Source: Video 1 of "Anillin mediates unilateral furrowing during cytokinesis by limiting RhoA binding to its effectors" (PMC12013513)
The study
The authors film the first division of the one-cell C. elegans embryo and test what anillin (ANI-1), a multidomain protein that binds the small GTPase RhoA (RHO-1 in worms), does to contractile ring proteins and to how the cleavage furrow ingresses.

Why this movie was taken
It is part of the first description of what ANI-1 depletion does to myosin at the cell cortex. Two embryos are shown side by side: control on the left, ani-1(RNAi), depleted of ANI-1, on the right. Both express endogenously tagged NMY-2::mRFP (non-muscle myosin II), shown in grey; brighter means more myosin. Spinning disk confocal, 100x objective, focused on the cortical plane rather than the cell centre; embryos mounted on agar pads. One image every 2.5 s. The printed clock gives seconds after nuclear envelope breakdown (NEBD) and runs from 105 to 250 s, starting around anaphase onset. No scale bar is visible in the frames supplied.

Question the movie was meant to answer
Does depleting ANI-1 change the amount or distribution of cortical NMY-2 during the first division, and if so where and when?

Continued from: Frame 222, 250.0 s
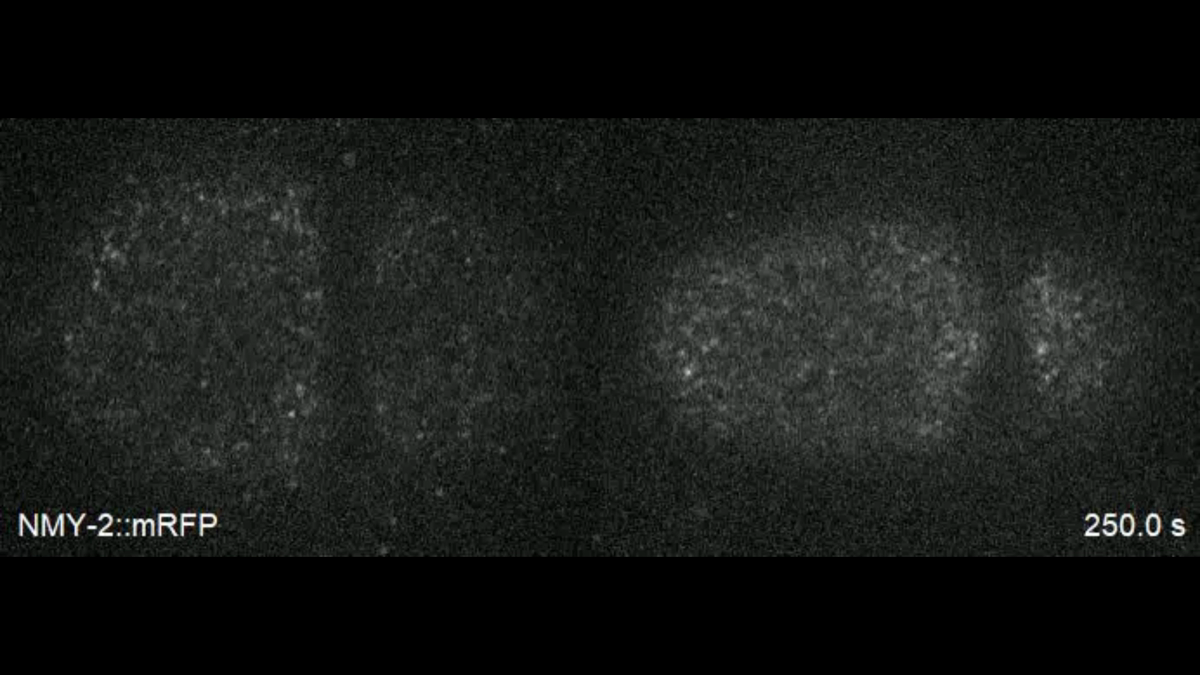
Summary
The one-cell embryo divides by recruiting myosin to its equatorial cortex, where RHO-1 activity is known to be high, and gathering it into a contractile ring. At 105 s NMY-2 forms scattered foci in both embryos. In the control, foci build a broken equatorial line by 127.5 s while the whole cortex rotates, fastest around 142.5-152.5 s at 4-5% of embryo length per 2.5 s. The outline indents by 172.5-175 s, the equatorial cortex shortens by 2-3% per 7.5 s, and the ring ingresses past the imaged cortex by about 210 s.

In the ANI-1-depleted embryo, early clusters come and go. By 167.5 s NMY-2 spans the equator in a finely granular zone, which narrows from 0.28 to 0.20 of embryo length by 190 s as it brightens. From about 160 s its anterior cortex turns slowly, opposite to the control. Indentation is clear near 185-190 s, deepens after 205 s, and the ring leaves the plane by 222.5-235 s. Lip myosin then declines in both, probably through disassembly and loss of focus. Neither view shows ring closure.

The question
Yes for this pair, with one embryo each. At 162.5 s, before either furrows, equatorial NMY-2 above the mid-anterior level is only slightly higher in the depleted embryo (about 1.2-fold). It then keeps rising to about twice the control's highest value by 190 s, while the control stays level. That would fit ANI-1 normally limiting myosin recruitment or retention. Distribution differs mainly in texture: the depleted zone is finer and more even, without circumferential streaks, while the control is clustered. The two zones are similar in width at 167.5 s. A second pair from this study, with NMY-2::mKate, also shows a finer and about twofold brighter equator after ani-1(RNAi). However, the depleted embryo here starts brighter overall, focal areas differ, display scaling is unknown, and from about 200 s the control ring is sinking out of focus.

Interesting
1. The control turns fast (about 127-168 s), whereas the depleted cortex turns slowly, late and the opposite way, its anterior ahead of its equator. ANI-1 is unlikely to be required for rotation: in the second pair the depleted cortex rotates as fast as its control, about 7% of embryo length in 5 s. Rotation scales with compression (PMC6803361), and this control shows about half as much again of in-focus cortex, as a flatter embryo would. Flow tracking with matched compression would test it.

2. The depleted embryo furrows nearer its posterior end, at roughly three-quarters of visible length against about three-fifths in the control. The second pair shows no such shift (about 0.6), so tilt, focus or normal variation is the likelier explanation. Mid-plane imaging of spindle, furrow and daughter volumes would decide.

3. Indentation starts some 10-15 s late, yet then proceeds at a similar pace in this plane. Accumulated myosin may compensate once focused. Confidence is moderate for the delay in this pair and low for its generality, since the second depleted ring leaves its plane no later than its control. Anillin knockdown is known to make ring closure more symmetric (PMC10709429), and end-on views from this study agree: the depleted ring closes nearer the centre. Ring diameter in many such views, with partial NMY-2 reduction, would test compensation.

